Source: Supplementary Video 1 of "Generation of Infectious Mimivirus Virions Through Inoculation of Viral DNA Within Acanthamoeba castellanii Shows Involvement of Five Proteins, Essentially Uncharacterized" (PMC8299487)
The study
The authors inject DNA extracted from Acanthamoeba polyphaga mimivirus into single Acanthamoeba castellanii cells through a fine glass-like tip (0.5 µm inner diameter), and test whether virus is produced and whether proteins attached to the DNA matter.

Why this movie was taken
It is a check on the injected cells, filmed 24 h after microinjection. The injection mix contains a red fluorescent dye, rhodamine B dextran (70,000 molecular weight), which marks an injected cell; it does not report virus or DNA. The caption does not say whether viral DNA was in this injection. Left: a transmitted-light view of many amoebae with the dye signal overlaid in orange, scale bar 50 µm. Right: apparently an enlarged false-colour view of the dye signal (blue low, orange to yellow high); this panel is unlabelled and has no scale bar. The printed clock runs from 0 to 20:03.322, read as about 20 min, over 324 frames (about 3.7 s apart if evenly spaced).

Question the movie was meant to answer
What are the shape, movement and condition of a dye-marked amoeba a day after microinjection, compared with its unmarked neighbours?

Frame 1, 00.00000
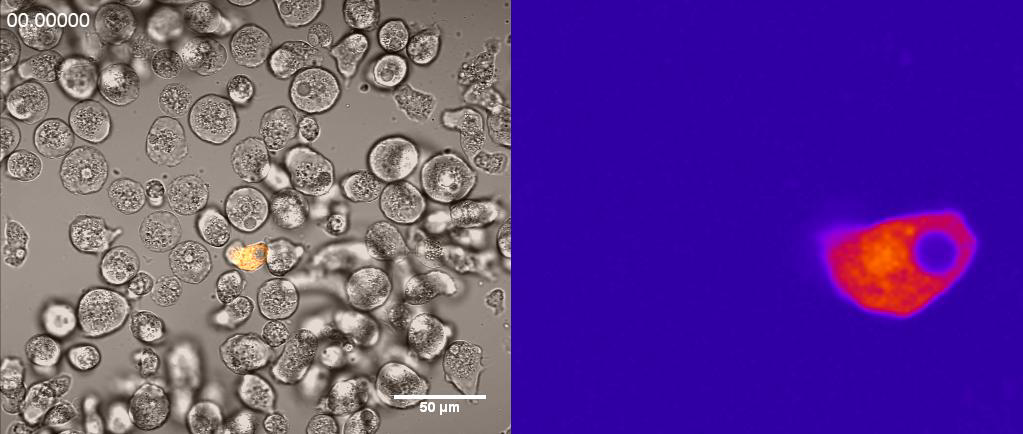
Acanthamoeba castellanii is a free-living amoeba that crawls by pushing out actin-filled, organelle-poor lobes and drawing its granular interior after them. Its contractile vacuole normally collects excess water, swells and then empties outside the cell, over roughly a minute or less in other work. Microinjection breaches the plasma membrane, so the test here is whether a cell that received the dextran a day earlier still holds its contents, moves and regulates its water as its neighbours do.

The marked amoeba has kept its membrane sealed well enough to retain dextran, which fills its body with no obvious halo of leaked dye. Its body is angular, about 20 µm long, and pressed against an unmarked cell, so it has not swollen into a ball. The dextran is brightest mid-body, probably where the cell is thickest, and is shut out of one round compartment about 5–6 µm wide. This is probably the contractile vacuole, although the nucleus also normally excludes dextran this large; emptying and refilling would settle it.

Many neighbours are rounded and granular, some with clear vacuoles, while others are elongated or bear clear lobes. Rounding is therefore common without the dye. One frame cannot show movement, and dextran says nothing about infection.

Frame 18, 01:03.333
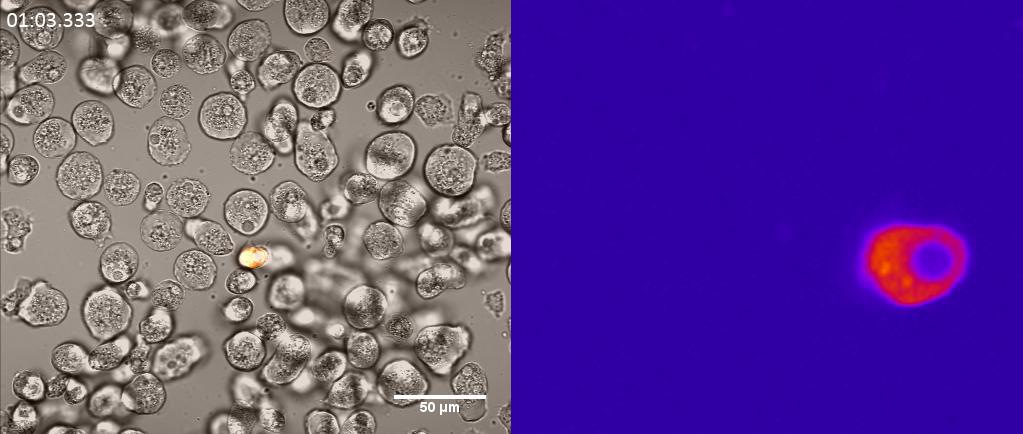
The marked amoeba is drawing itself in. Its end farthest from the dextran-free compartment retracts steadily, while the opposite end barely moves, so the body shortens from roughly 22 to 15 µm and its corners smooth into a compact oval. This one-sided retraction probably reflects actomyosin contraction and loosened attachment to the surface. No dextran cloud appears outside, yet the total dextran in view falls by nearly half, so part of the cell has probably risen out of the focal slice as it grew taller and rounder, rather than lost volume.

The round compartment persists for the whole minute, at about 5–6 µm, with no emptying seen. It is smooth and uniform, like the clear vacuole of a large neighbour that also does not empty, so persistence alone does not separate a slowly cycling vacuole from the nucleus.

Unmarked neighbours are active over the same minute: one spreads a clear lobe, and a small round one stretches into a pear shape. The marked cell can change shape too, but net crawling is not yet shown.

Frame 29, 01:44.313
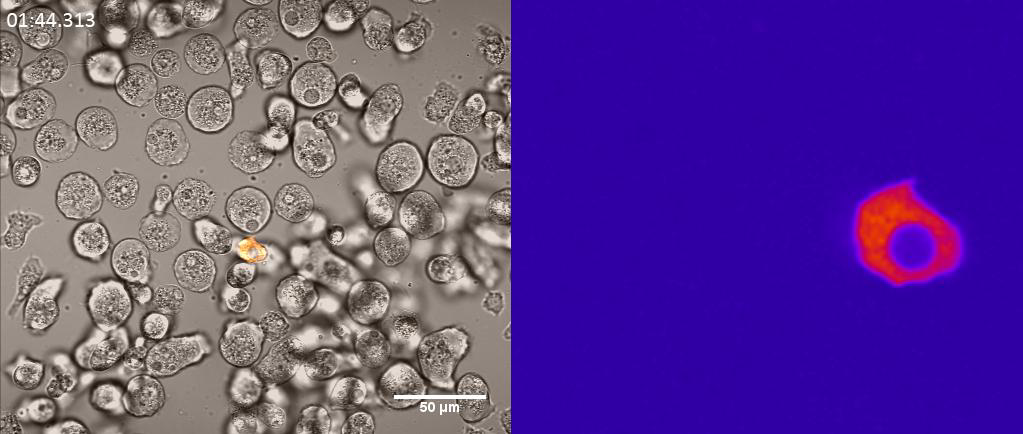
The marked amoeba has switched from drawing in to pushing out. Dextran appears faintly on the flank facing its large rounded neighbour by about 01:20, then fills a tapered projection by 01:37. The opposite edge also follows by about 3 µm, so the body is shifting rather than only stretching. Actin assembly probably pushes the new front while cortical contraction moves cytoplasm forward; the pointed tip could be an acanthopodium or the corner of a broader lobe. The cell also looks less refractile and its dextran edge sharper, suggesting it is flattening, although focus may contribute.

The dextran-free compartment moves from one end toward the cell's middle and looks slightly larger, about 6–7 µm. Slow filling would suit a contractile vacuole, but flattening or a different focal level through the compartment could do the same. An unmarked neighbour keeps a similar clear vacuole throughout.

Piled neighbours shift and come into focus, probably settling, so passive drift may add to the marked cell's displacement.

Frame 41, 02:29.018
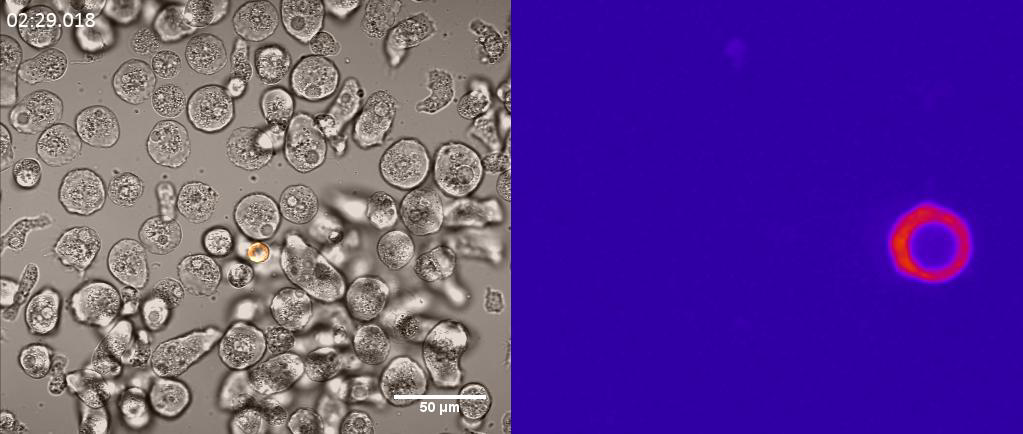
The marked amoeba has abandoned its push, and the part of it in focus has become round. Its tapered projection shrinks from 01:51, is a blunt corner by 02:06 and is gone by 02:14, leaving a nearly circular dextran outline about 11 µm across that then holds steady. Cortical actomyosin tension probably pulled the projection back as actin assembly slackened and adhesion weakened.

The whole cell has probably not shrunk to this size. The dextran in view has fallen to about a third of its starting total with no cloud outside, and pale, blurred material lies against the ring, so part of the amoeba has probably left the focal slice. A membrane rupture remains unlikely.

The dextran-free compartment stays at 6–7 µm and shows no emptying, so in this slice the cytoplasm is only a thin shell around it. That fits a large, slowly cycling vacuole or a nucleus.

An elongated unmarked neighbour rounds up over the same interval, so rounding is not peculiar to the injected cell. The adjacent large cell shifts about as far as the marked one, so my earlier reading of active body displacement now looks too strong.

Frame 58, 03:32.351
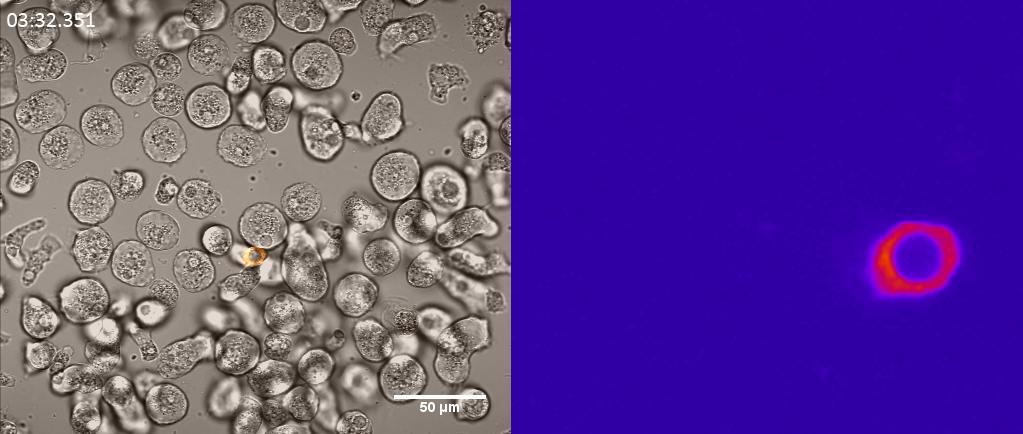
The marked amoeba holds its round outline for about 20 s, then begins to deform again. It stays nearly circular through 02:40. A faint dextran signal then appears on the flank facing away from its large rounded neighbour, over a pale, blurred body attached there, and a dextran-filled bulge thickens in that place by 03:10. By 03:32 the outline is angular. Cytoplasm is probably flowing into a lobe that lay above or below focus, or that lobe is settling into the focal slice; a leak would not refill. However, the large neighbour moves toward the marked cell as it shifts about 3 µm, so pushing by that neighbour could also squeeze it out of round.

The dextran-free compartment stays near 6–7 µm and is left off-centre as cytoplasm collects on one side. In transmitted light it is smooth and uniform, like the clear vacuole of the neighbour it touches, with no nucleolus visible. A vacuole therefore fits better than a nucleus. Neither cell's compartment empties in 3.5 min, so slow cycling is not peculiar to the injected cell.

Unmarked neighbours also reshape: one rounded cell becomes lobed, and another, beside the marked cell, elongates.

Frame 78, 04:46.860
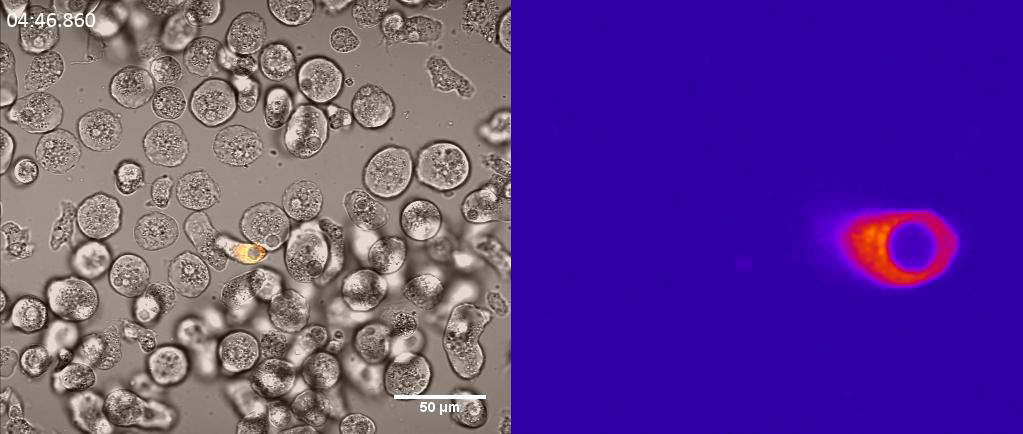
The marked amoeba pushes out on the side away from its large rounded neighbour, first tentatively and then more firmly. Cytoplasm gathers there by 03:58, but the dextran outline is rounder again by 04:09–04:20. A tapered, dextran-filled projection then forms within about 15 s and broadens by 04:46, lengthening the dextran outline from about 13 to 17–19 µm. Beyond it a pale lobe tapers on toward an elongated neighbour, making the whole cell about 25 µm long. Actin assembly or local cortical weakening probably opens the way, with contraction driving cytoplasm into it.

The opposite edge barely moves, so this is extension without net crawling. The large neighbour also stays nearly in place, making my earlier squeezing explanation less likely. Faint dextran again appears before the projection fills, so the lobe was at least partly there already and some apparent growth is probably tilting or cytoplasm entering a thin region.

The dextran-free compartment remains at 6–7 µm without visible emptying and still looks like its neighbour's clear vacuole.

Unmarked cells also reshape: the small round one beside it elongates, while a nearby pear-shaped cell compacts. The marked cell's behaviour thus stays within their range.

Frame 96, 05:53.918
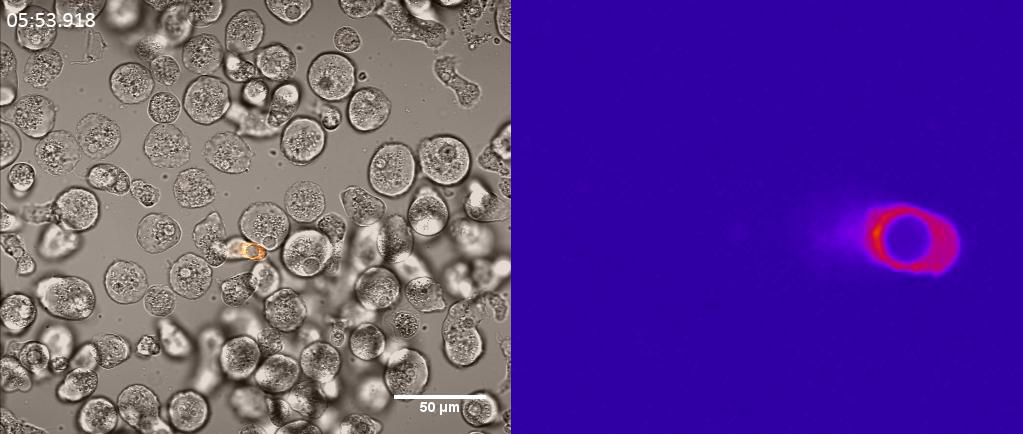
The marked amoeba keeps its second projection out, although dextran largely leaves view there. The dextran-filled part holds, perhaps lengthening slightly, until about 05:09, then shortens steadily from about 19 to 14–15 µm while the opposite end stays put. In transmitted light a pale, granular lobe remains continuous with it, so the whole cell is still about 24 µm long, and a diffuse dextran haze covers that lobe. The bright cytoplasm dims as well. Contraction may be moving dextran-rich cytoplasm back out of a thin lobe, or the lobe may be lifting off the focal slice as adhesion is lost. A slow leak or bleaching could contribute, but neither readily explains such one-sided dimming.

The dextran-free compartment stays at 6–7 µm. The adjacent unmarked cell also keeps a similar clear vacuole, which fits a slowly cycling vacuole in both.

Another unmarked amoeba, rounded at first, pushes out a clear cap from about 05:20 and becomes pear-shaped.

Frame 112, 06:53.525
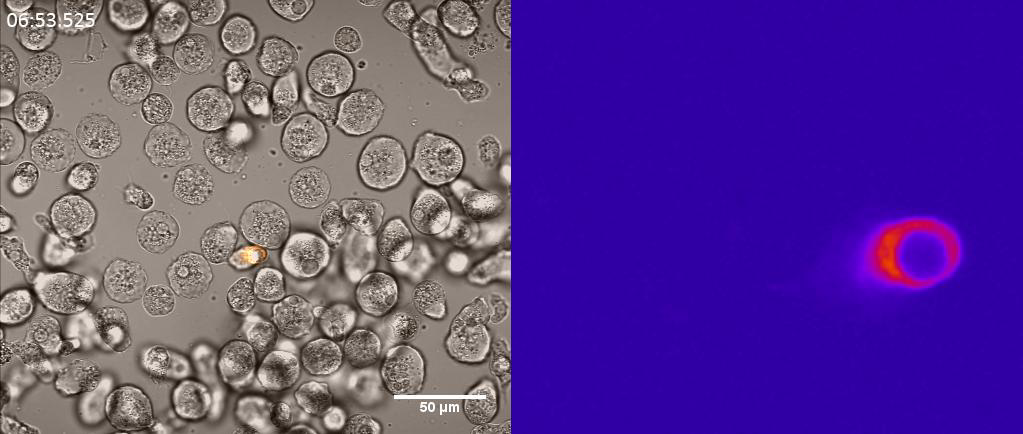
The marked amoeba briefly refills its projection, then becomes compact in the focal slice. The dextran haze sharpens into a tapered front by 06:12 and shortens to a stub by 06:23. By 06:42 dextran forms a nearly round outline about 12–14 µm across. Cortical contraction probably drives cytoplasm back into the body. A pale, granular lobe still projects from it, shorter than before, so the front has thinned, drawn back in part and left focus rather than been fully absorbed. The opposite edge again barely moves, so this cycle brings no clear crawling.

The front's recovery after dimming argues against bleaching or steady leakage as the cause and favours movement through focus. A residual haze follows the pale lobe as it shifts, as expected if it belongs to the same amoeba; light scattered by a neighbour could also do this.

The dextran-free compartment stays at 6–7 µm but moves roughly 2 µm toward the stationary end as cytoplasm collects at the former front. It does not visibly empty.

Unmarked cells contract similarly: an elongated one nearby rounds up, and another withdraws its clear cap.

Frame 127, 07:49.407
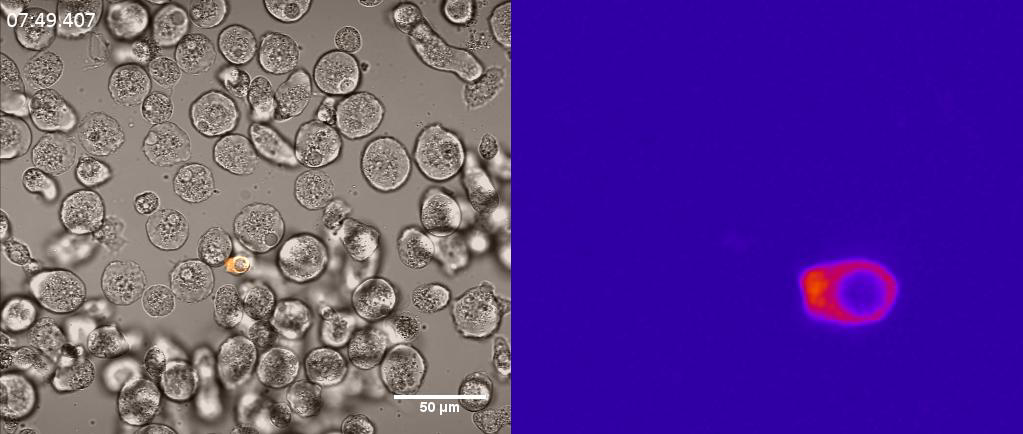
The marked amoeba now makes its first convincing crawling step: front first, then rear. By 07:12 dextran-rich cytoplasm fills a broad, angular front where the pale lobe lay, with a thin spike at 07:04 that may be an acanthopodium. The rear stays put until about 07:19, then follows about 9 µm, mostly between 07:30 and 07:49, as the body shortens from roughly 19 to 14 µm. This order suggests actin-driven extension and adhesion, then rear contraction and release; adjacent cells shift only about 2–3 µm, so drift explains only part of it. The abrupt filling means some of the apparent front growth is the lobe entering focus.

The dextran-free compartment rides at the rear, where Acanthamoeba often carries its contractile vacuole, but still does not empty. The rounded neighbour it touches likewise keeps its clear vacuole. By contrast, another large unmarked cell, just beyond that neighbour, loses a clear vacuole near its edge between 07:19 and 07:30, probably by discharge, although cell rolling or focus could hide it.

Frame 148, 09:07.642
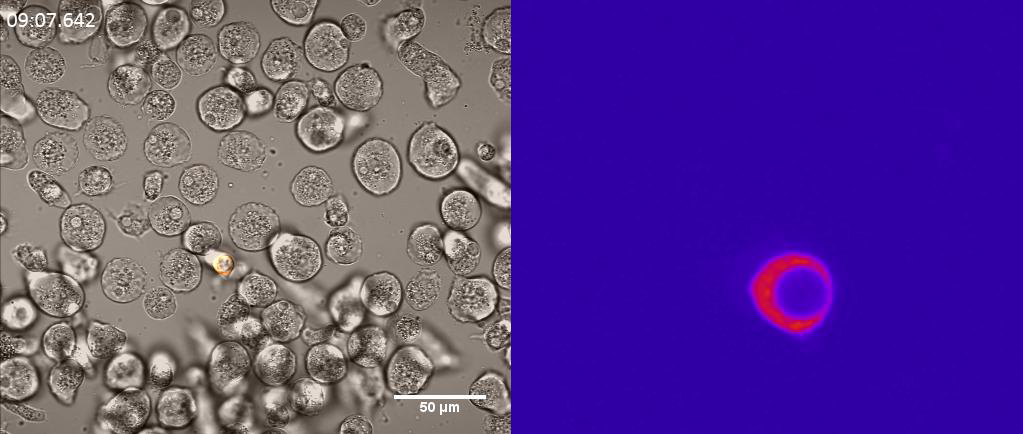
The marked amoeba does not visibly follow its step with a second one: its dextran outline becomes round, then starts to polarise again. The dextran-rich front is drawn in between 08:04 and 08:41, leaving a ring about 11 µm across, probably as cortical tension overtakes actin-driven extension. Dextran in view is then only about a fifth of its starting total, and pale, blurred material stays against the ring, so much of the amoeba has probably left the focal slice and the ring understates the cell. By 08:56 a short, pointed bulge fills on one flank, and by 09:07 dextran has collected along the leading side and that side is angular.

The cell nevertheless shifts another 8–10 µm in its earlier direction, mostly without a clear front in focus. A lobe outside the slice could be crawling, but two adjacent unmarked cells move similarly, up to about 7 µm, while others stay put, so local pushing or dragging fits as well.

The dextran-free compartment stays about 7 µm wide without emptying. It becomes nearly central in the ring, so its rear position was transient and does little to support a contractile vacuole.

Unmarked neighbours differ: one compact cell spreads into a thinner, paler oval, while a lobed one becomes compact.

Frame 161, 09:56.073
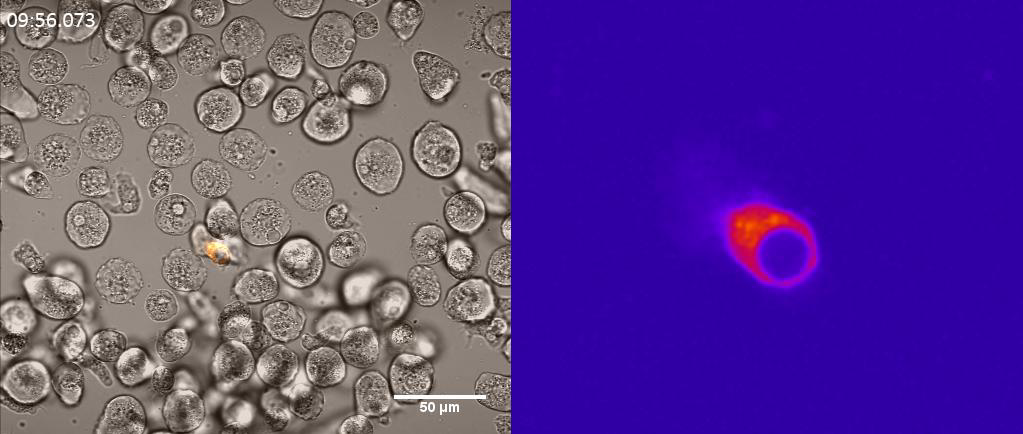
The marked amoeba carries its renewed polarisation through into a directed shift. Dextran-rich cytoplasm leaves the trailing side, where only a thin shell remains, and collects in the advancing end. By 09:56 the near-circular cell is a teardrop about 15 µm long, and its dextran-free compartment has moved some 6 µm, with the trailing edge following throughout rather than in a late step. Actin-driven extension with rear contraction probably drives this, but the unmarked cell ahead moves about 14 µm as it pushes out a clear cap, so traction between the two could help; two other neighbours shift only about 3 µm.

From about 09:41 a faint dextran haze spreads ahead of the bright front, over a clear, angular body. It could be a thin or out-of-focus lobe of the same amoeba; a small leak or scattered light is not excluded.

The compartment remains about 7 µm wide, does not visibly empty and again sits at the rear.

Elsewhere an elongated unmarked amoeba contracts into a compact triangle by 09:41, so neighbours still polarise and contract as the marked cell does.

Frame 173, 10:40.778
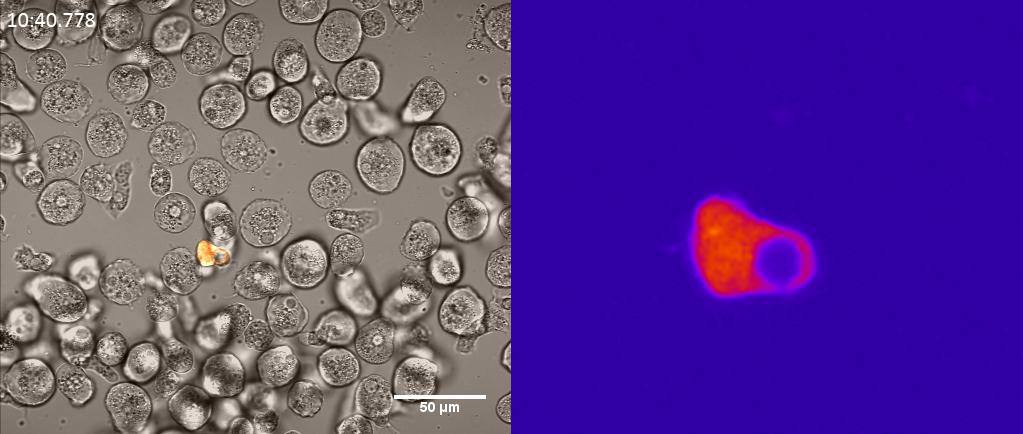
The marked amoeba carries its front outward, then redirects it before its rear follows. By 10:10 dextran-rich cytoplasm fills a long, blunt lobe where the faint haze lay, and the body reaches about 23 µm. This favours an out-of-focus or initially thin lobe over the leak I left open, so part of the rapid lengthening may be the lobe settling into view. A second bulge fills on one flank by 10:25 while the first lobe's tip draws back. By 10:40 the front is a broad wedge about 13 µm wide, probably because actin assembly and cortical tension have redistributed around it.

The dextran-free compartment shifts by only 1–2 µm at the narrow rear, so the cell has turned its front without crawling. The compartment shrinks slightly, from about 7 to 6 µm; focus could explain this, and it is not a discharge.

A compact unmarked amoeba also elongates, to about 25 µm, so such reshaping remains shared with neighbours.

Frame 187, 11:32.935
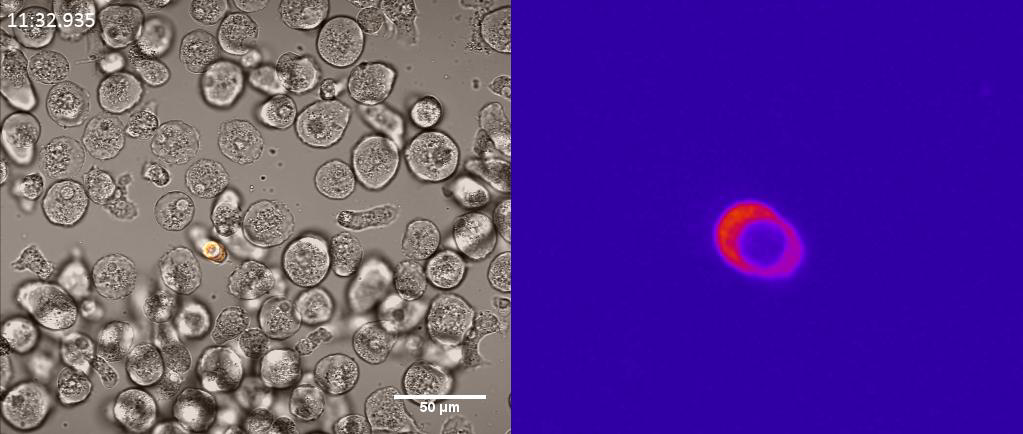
The marked amoeba does not turn its redirected front into a crawling step; dextran drains from most of it. The wedge smooths into a broad, rounded lobe and edges forward about 1 µm by 10:59, then the dextran edge pulls back about 4 µm, fastest until 11:14. The rear gathers into a short point at about 11:14, which is soon absorbed, leaving an oval about 13–14 by 10 µm. Cortical contraction probably draws both ends inward, while the dextran-free compartment moves some 3–4 µm toward the front.

The cell becomes strongly refractile, as if tilting or growing taller. Dextran in view falls by about half, where simple thickening should brighten it, and a blurred refractile body reappears beside the front. Much of the front has therefore probably left focus rather than been withdrawn. No dextran cloud suggests a leak.

The compartment regains about 7 µm without emptying. By contrast, the large neighbour that the marked cell touched earlier loses its clear vacuole within about 4 s, at 11:03–11:07. Small vesicles lie at the same site afterward while the cell's outline stays in focus, so this is probably a contractile-vacuole discharge.

An unmarked amoeba nearby extends a thin spike, probably an acanthopodium, by 10:59; it blurs away by 11:32.

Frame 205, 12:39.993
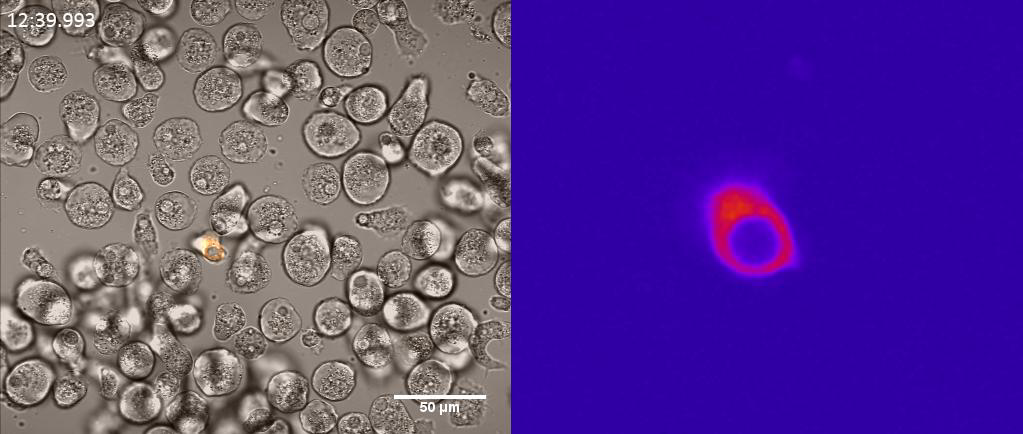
The marked amoeba shows a long front again. By 11:44 a pale lobe runs out from its dextran-rich body, and by 11:55 faint dextran follows it for about 15 µm. It came into view within a few seconds, so tilting or flattening probably contributed as much as growth. Its dimness fits a thin or out-of-focus lobe, although scattered light on an adjacent cell remains possible. From about 12:06 the lobe shortens while dextran strengthens at its base, and by 12:39 the body is an angular wedge about 17 µm long, as if cortical contraction had drawn cytoplasm back.

The dextran-free compartment moves only 1–2 µm and does not empty, so the cell has not crawled. Its rear rim brightens again, so the earlier dimming was probably focal rather than loss of dye.

By contrast, a flattened unmarked amoeba crawls steadily for over 20 µm, passing a rounded neighbour that stays put. The marked cell still reshapes but does not match this persistent travel over the same minute.

